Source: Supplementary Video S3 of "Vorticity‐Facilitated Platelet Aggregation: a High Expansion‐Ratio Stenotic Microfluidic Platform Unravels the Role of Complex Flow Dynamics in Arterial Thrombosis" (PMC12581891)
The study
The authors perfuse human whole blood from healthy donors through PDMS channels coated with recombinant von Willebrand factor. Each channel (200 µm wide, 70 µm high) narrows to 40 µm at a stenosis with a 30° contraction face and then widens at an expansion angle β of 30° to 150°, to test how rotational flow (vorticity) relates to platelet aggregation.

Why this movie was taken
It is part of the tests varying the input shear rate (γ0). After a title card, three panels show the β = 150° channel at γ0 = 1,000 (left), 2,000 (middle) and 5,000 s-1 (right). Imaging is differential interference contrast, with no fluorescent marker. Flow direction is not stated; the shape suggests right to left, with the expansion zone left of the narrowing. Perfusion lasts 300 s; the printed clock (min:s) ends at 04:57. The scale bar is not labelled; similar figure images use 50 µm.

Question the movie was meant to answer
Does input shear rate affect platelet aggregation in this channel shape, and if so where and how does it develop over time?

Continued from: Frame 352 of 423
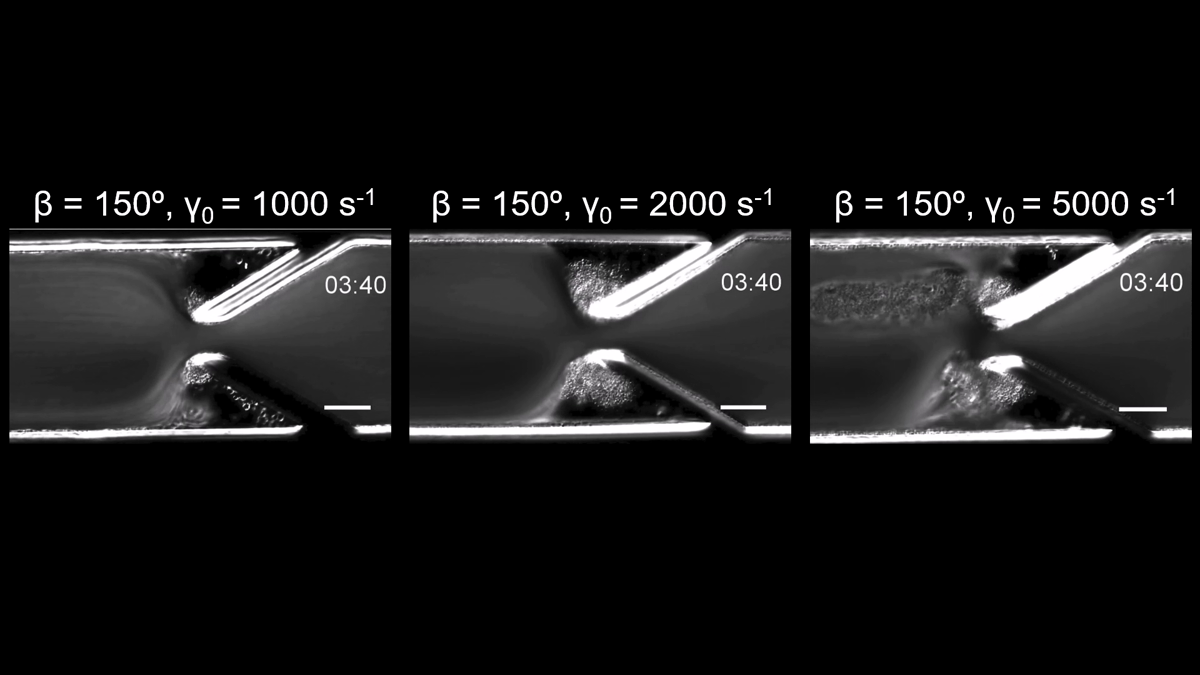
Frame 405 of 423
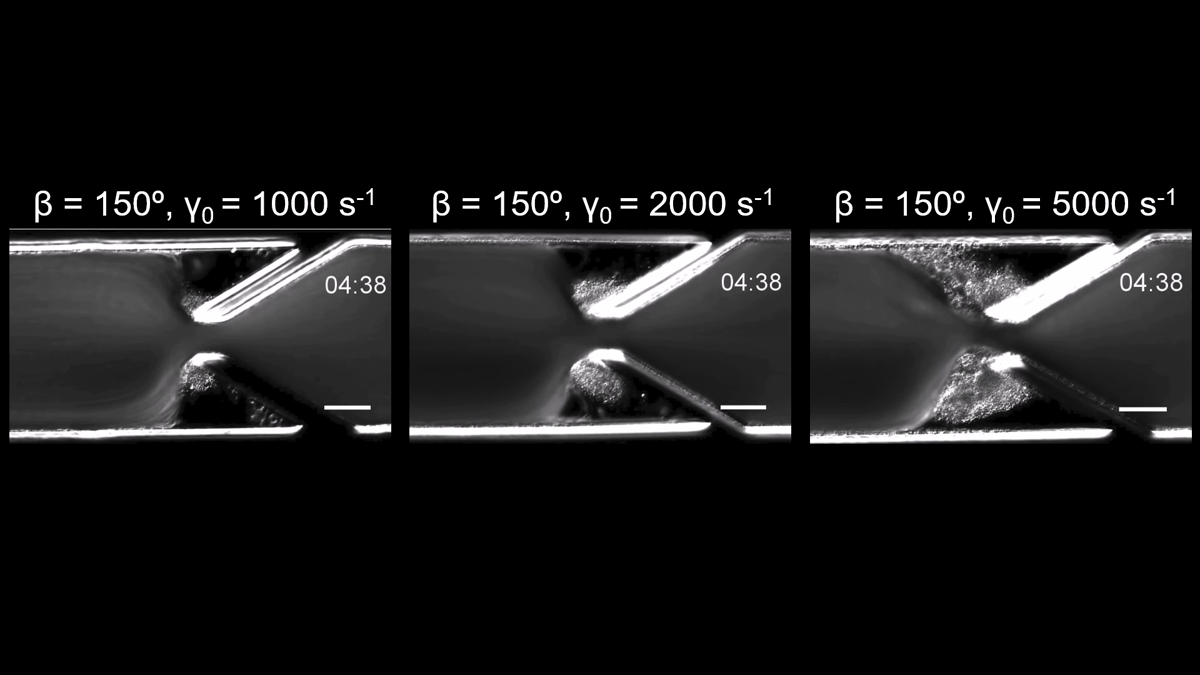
Platelet aggregates at 5,000 s⁻¹ settle from extension and breakage into two wedges that fill the downstream part of each pocket. The long upper strand broadens and shifts toward the side wall by 03:49, then parts between 03:59 and 04:02. Its downstream remnant stays where it was and erodes in place until about 04:10, which supports anchorage to the floor or ceiling. The upstream part joins the tip mass to the side wall and persists to 04:38. The lower mass stretches downstream to 04:09, then steepens while keeping its area, so it is mainly reshaped. Blood now follows a smooth funnel between the wedges, so the aggregates have probably made the abrupt expansion more gradual and reduced the drag on themselves.

At 2,000 s⁻¹ the upper mass keeps shrinking to 04:15, to less than half its earlier peak. The lower mass refills its pocket until about 04:00, then loosens: separate grains drift off its sheltered side at 04:15–04:17 and are largely lost by 04:30. This favours unbinding over contraction; from other work, VWF–platelet aggregates can dissociate when shear falls (PMC12687593). Turning eddies return in both pockets from 04:14–04:15, and bright cells near the lower wall at 04:28 ride the edge of one, so they are probably red cells rather than shed fragments.

At 1,000 s⁻¹, deposits remain small.

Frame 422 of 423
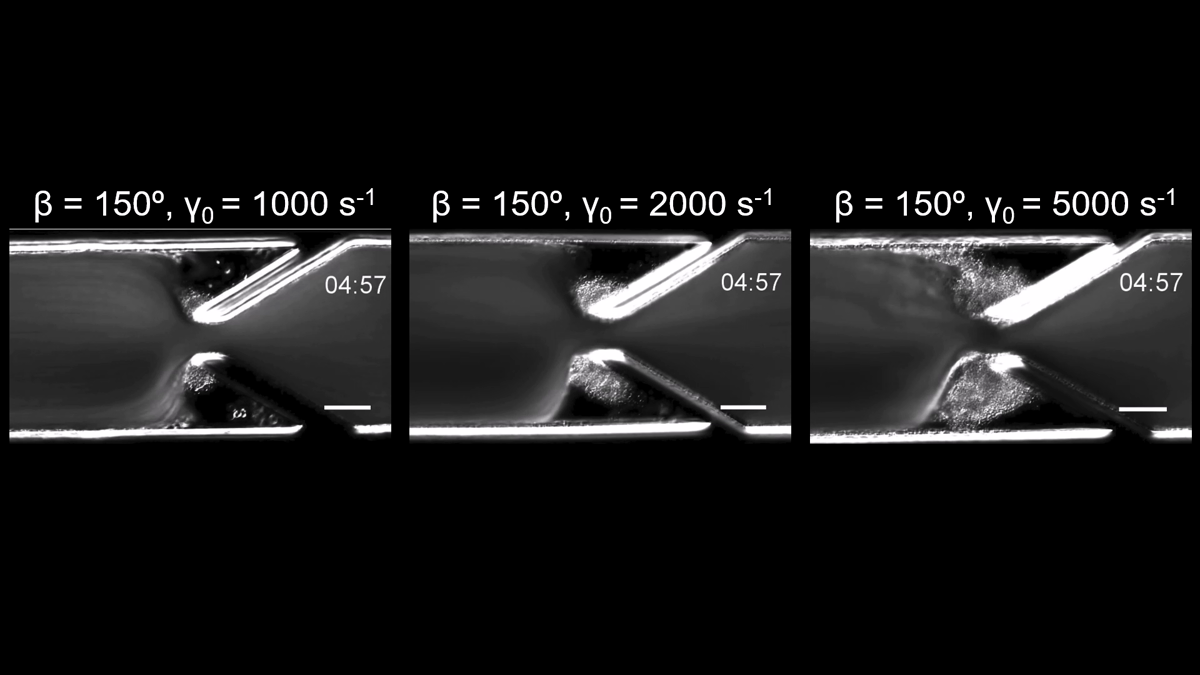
Platelet aggregates at 5,000 s⁻¹ are still being reshaped as perfusion ends, so the wedges were less settled than I suggested. A bright lump appears on the throat-facing edge of the lower mass at 04:43. By 04:45 its downstream face is steeper and a cell-poor gap separates it from the blood stream, which now turns more sharply toward the side wall. The step takes about a second and the mass keeps roughly its whole area, so a local loss or folding at the jet edge is more likely than contraction of the bulk, although no fragment is resolved leaving. The upper mass loses much of its downstream reach after 04:47, and blurred lumps in the adjoining blood at 04:54–04:57 suggest that loosely bound material is shedding or folding.

At 2,000 s⁻¹ the shrunken masses hold their size while the eddies beside them keep fading and turning again, clearest at the upper mass at 04:44–04:47. Deposits at 1,000 s⁻¹ stay small while pocket cells come and go.

Input shear therefore goes with aggregate size and turnover more than with starting site: all three begin at the tips, 5,000 s⁻¹ leads through the first minute, 2,000 s⁻¹ from about 01:15 to 03:00, and 5,000 s⁻¹ ends with about twice the area of 2,000 s⁻¹ and six times that of 1,000 s⁻¹. Single runs cannot isolate vorticity from shear or platelet delivery.

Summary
Blood leaving each stenosis separates into a jet and two eddies, already turning at 00:00. From other work, platelets grip shear-stretched VWF through GPIbα, then bridge to one another through αIIbβ3; the movie shows only the resulting masses. Small deposits, probably platelets, mark the downstream tips at all three shear rates by 00:11, while loose pocket cells keep exchanging. At 1,000 s⁻¹ they grow to compact clumps by about 01:40 and then stay small. At 2,000 s⁻¹ one clump is lost at 00:37 and rebuilt by 01:08; both tip masses then fill much of their pockets, peaking near 02:40. The lower mass breaks down partly at 02:55, regrows and loosens again after 04:15; the upper shrinks from about 03:25, and turning eddies return by 04:15. At 5,000 s⁻¹ growth is steady until 02:59, when a tail appears within a second; a strand pulled off at 03:26 parts after 03:59 and erodes. Wedge-shaped masses remain.

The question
Partly answered. Input shear goes with clear differences in aggregate size, timing and stability, but not in starting site: aggregates begin at the downstream tips in all three channels (frames 157–169) and extend along the jet edge and into the pockets. Summed over both sides, 5,000 s⁻¹ leads at 01:08 (frame 215), 2,000 s⁻¹ at 02:28 (frame 288, about 9,500 against 6,700 µm²), and 5,000 s⁻¹ ends largest (frame 422, about 11,000 against 5,500 and 1,800 µm²). The middle ranking is fragile: another 2,000 s⁻¹ run of this channel shape, in the paper's Video S2, had only about 5,000 µm² at 02:28 and kept its masses to the end. Each condition here is one run without a platelet marker. Raising shear also changes platelet delivery, drag and eddy strength together, so the movie cannot show that vorticity is the cause.

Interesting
The 2,000 s⁻¹ aggregates shrink during continued perfusion by abrupt loss and by grains scattering from their sheltered side, which favours platelets unbinding over contraction. VWF–platelet aggregates can dissociate when shear falls (PMC12687593), so growing into slow fluid might weaken a mass. I am fairly confident of the loss, less so of the reason. Labelled platelets, αIIbβ3 blockade and blebbistatin would separate these causes.

Aggregates start at the tips and grow beside both full and empty eddies. In another stenosis they also began at the contraction tip, where no vortex had formed (PMC3806794). Eddies may matter more for later retention than for first capture; this is speculative. Separately labelled red cells and platelets with high-speed imaging would test it.

Aggregates may limit their own growth by reshaping the flow. At 2,000 s⁻¹ the eddies vanish as masses grow and return as they shrink; at 5,000 s⁻¹ wedges smooth the expansion. Displacement is fairly likely, feedback on growth speculative. Particle tracking around living aggregates, and rigid replicas of their shapes perfused with fresh blood, could test it.

